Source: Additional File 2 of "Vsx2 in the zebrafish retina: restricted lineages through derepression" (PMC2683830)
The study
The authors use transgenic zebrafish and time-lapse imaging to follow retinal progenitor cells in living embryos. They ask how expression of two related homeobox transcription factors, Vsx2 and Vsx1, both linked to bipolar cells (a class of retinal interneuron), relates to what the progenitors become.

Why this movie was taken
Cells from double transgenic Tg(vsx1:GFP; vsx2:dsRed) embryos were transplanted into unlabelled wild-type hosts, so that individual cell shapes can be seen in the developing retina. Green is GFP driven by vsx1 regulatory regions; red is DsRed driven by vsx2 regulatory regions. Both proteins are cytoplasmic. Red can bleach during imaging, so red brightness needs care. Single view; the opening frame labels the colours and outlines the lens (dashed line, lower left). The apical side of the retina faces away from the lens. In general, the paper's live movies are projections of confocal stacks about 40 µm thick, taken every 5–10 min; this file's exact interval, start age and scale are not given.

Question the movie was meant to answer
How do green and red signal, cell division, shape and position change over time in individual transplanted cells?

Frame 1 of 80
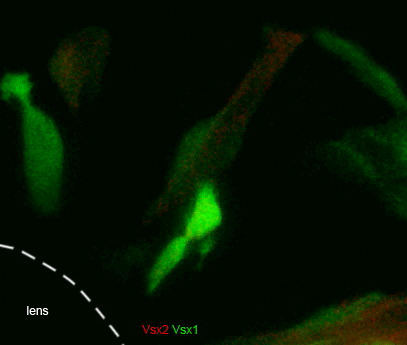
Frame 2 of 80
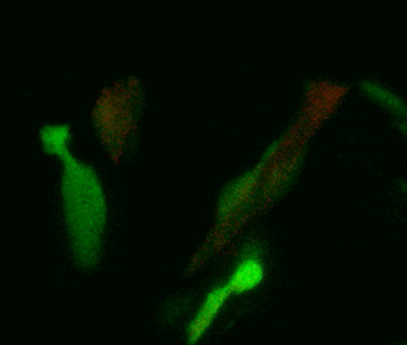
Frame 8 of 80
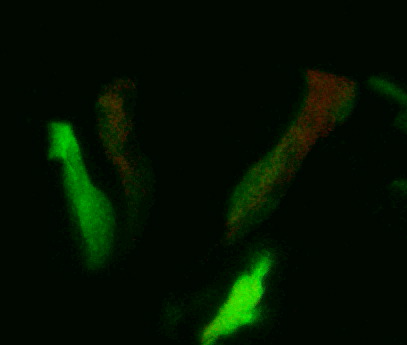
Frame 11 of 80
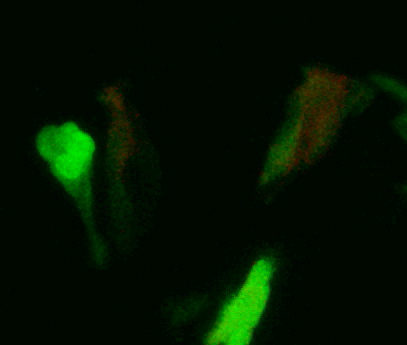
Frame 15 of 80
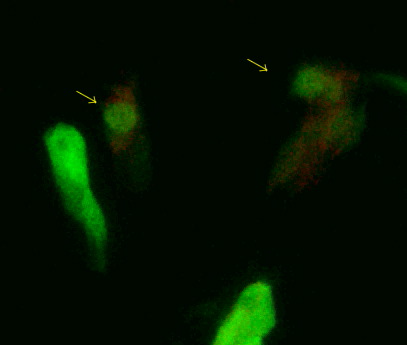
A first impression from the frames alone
Early vsx1:GFP brightness does not predict the bipolar-like outcome; the brightest and dimmest groups swap places. The cells brightest for vsx1:GFP at frame 1 never draw out the compact body, thin process and single-depth ending seen later, and they become the dimmest GFP profiles. The two weak groups become bright and bipolar-like. The one-step drop at frame 60 is an imaging change and cannot count, but the left column already looks dimmer at frames 43-50 than at frames 11-16. The lens-side cell also drifts from almost pure GFP to mixed GFP and DsRed between about frames 16 and 57, opposite to the shift expected from DsRed bleaching. Either early vsx1 promoter activity occurs in cells not destined to be bipolar and then ends, or GFP is diluted by growth or division, or the cells move in depth. The first option would mean early reporter activity is separate from bipolar commitment.

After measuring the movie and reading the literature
Brightest early cells overtaken, but fate unknown
In one transplanted fish retina, two dim cell groups overtake two bright ones in green because the dim ones brighten; the bright cells' apparent fading is largely changes in imaging settings and spreading of a steady total, and what the bright cells become was not seen.

What the bright cells become is not shown by this movie: no markers, projections only, and the record ends while the one readable bright column is still changing. That limits everything below.

The swap in brightness is real. By frame 59, the last before the large settings change, 2 of 2 initially weak groups outshine 2 of 2 bright ones: mean green 81 and 82 against 50 (left column) and 56 (lens-side), from 23, 26, 63 and 78 at frame 2. The driver is the weak groups: their summed green rises from 73k to 440k and from 257k to 623k.

Loss of GFP from the left column is not shown. The first reader missed a step at frames 17-18, where green falls in 4 of 4 groups while red in the dim groups does not. The comparison of frames 11-16 with 43-50 straddles it. The two unclipped groups lose 42% of summed green at that step; scaling the column's 480k likewise predicts about 278k, and frames 38-59 give 304-342k. Against a simple reading, its mean falls from 74 to 50 and its 95th percentile from 154 to 91 over frames 18-59 as its area grows. Dilution or spreading fits, but so could ended transcription with lasting protein.

The lens-side drift from green to mixed is mostly the same step: red/green goes from 0.16 to 0.23 between frames 17 and 18 and is 0.24 at 52-55. A rise to 0.33 by 59 is left unexplained. The profile also shrinks and re-expands twice with both colours, which fits depth or shape change. Figure 5 crops it at the lens outline. Its fate is unreadable.

'Never bipolar-like' is premature for the left column. It rounds up in three episodes (frames 11-12, 30-32, 56-59), consistent with cycling. At 71-80 a compact core appears and moves apically, as at the right group's onset. The clean rise is from 20-25 to 33 by frame 72; later values cross a settings change. No basal ending forms.

The paper reports vsx1:GFP in early progenitors, later restriction to the inner nuclear layer and occasional amacrine cells, with regional progenitor signal in Figure 3. It does not comment on the left column. In Additional file 3, 2 of 2 early-green regions are overtaken, but one keeps its signal and the other loses and regains it, so persistence is not general.

Best reading, about even odds: one column of cycling progenitors carrying early reporter and lagging its neighbours. Separation of early reporter from bipolar commitment remains untested.

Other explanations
1. Early vsx1 activity in cells not destined to be bipolar, then ended. For: no bipolar shape by frame 80; the paper reports some vsx1:GFP amacrine cells; falling mean. Against: summed green does not fall in frames 38-59. GFP is stable, so ended transcription with persisting protein is not excluded. About 0.2.
2. Depth or z-window. For: lens-side profile thins and re-expands with both colours; groups diverge at 60-61. Against: left-column total is steady in 38-59. About 0.65 as main cause of the lens-side swings; about 0.2 for the left column.
3. Settings change alone. Explains most of the lens-side red/green change and much of the left column's apparent drop. It cannot explain overtaking, which occurs inside frames 18-59: below 0.05 for that.
4. Dying cells (blebs at 56-59). Column persists to 80 and similar rounding at 11-12 resolved. About 0.05.
5. Lens-side profile is not neural retina: Figure 5 draws it touching the lens outline. About 0.3, undecidable.

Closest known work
Nearest: PMC2683830 (source, opened). Same: early vsx1:GFP in progenitors, later strong rise in bipolar cells, some amacrine expression. Left as new: only the unremarked behaviour of one initially bright column and the measured green steps.
PMC10212559 (zebrafish vsx1/vsx2 knockouts, passages opened): Vsx2 precedes Vsx1 in undifferentiated progenitors, later both mark complementary bipolar sets. No single-cell brightness against fate.
PMC5183629 (transient Vsx1 in mouse spinal V2 precursors) and PMC2746205 (transient Ptf1a in zebrafish amacrine cells): abstract openings only, different tissue or gene.
Nine searches found no test of early vsx1:GFP brightness against fate; vsx1 papers outside the open collection could not be checked.

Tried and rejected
Reading 43-50 v 11-16 as GFP loss: rejected, it crosses the 17-18 step and the scaled sum does not fall. Lens-side red/green drift as biology: mostly rejected, though the rise to 0.33 at 57-59 is left over. Sums after frame 59: not used, the fixed threshold loses most of the dimmed column and greens are posterised. 'No bipolar form' as a final outcome: rejected, the column is still changing at 71-80. Registration at join 1-2 was imprecise and not used for gain. The printed comparison of the 17-18 step with ordinary frame-to-frame ratios was cut off in a check and is not relied on; per-frame means in a check were used.

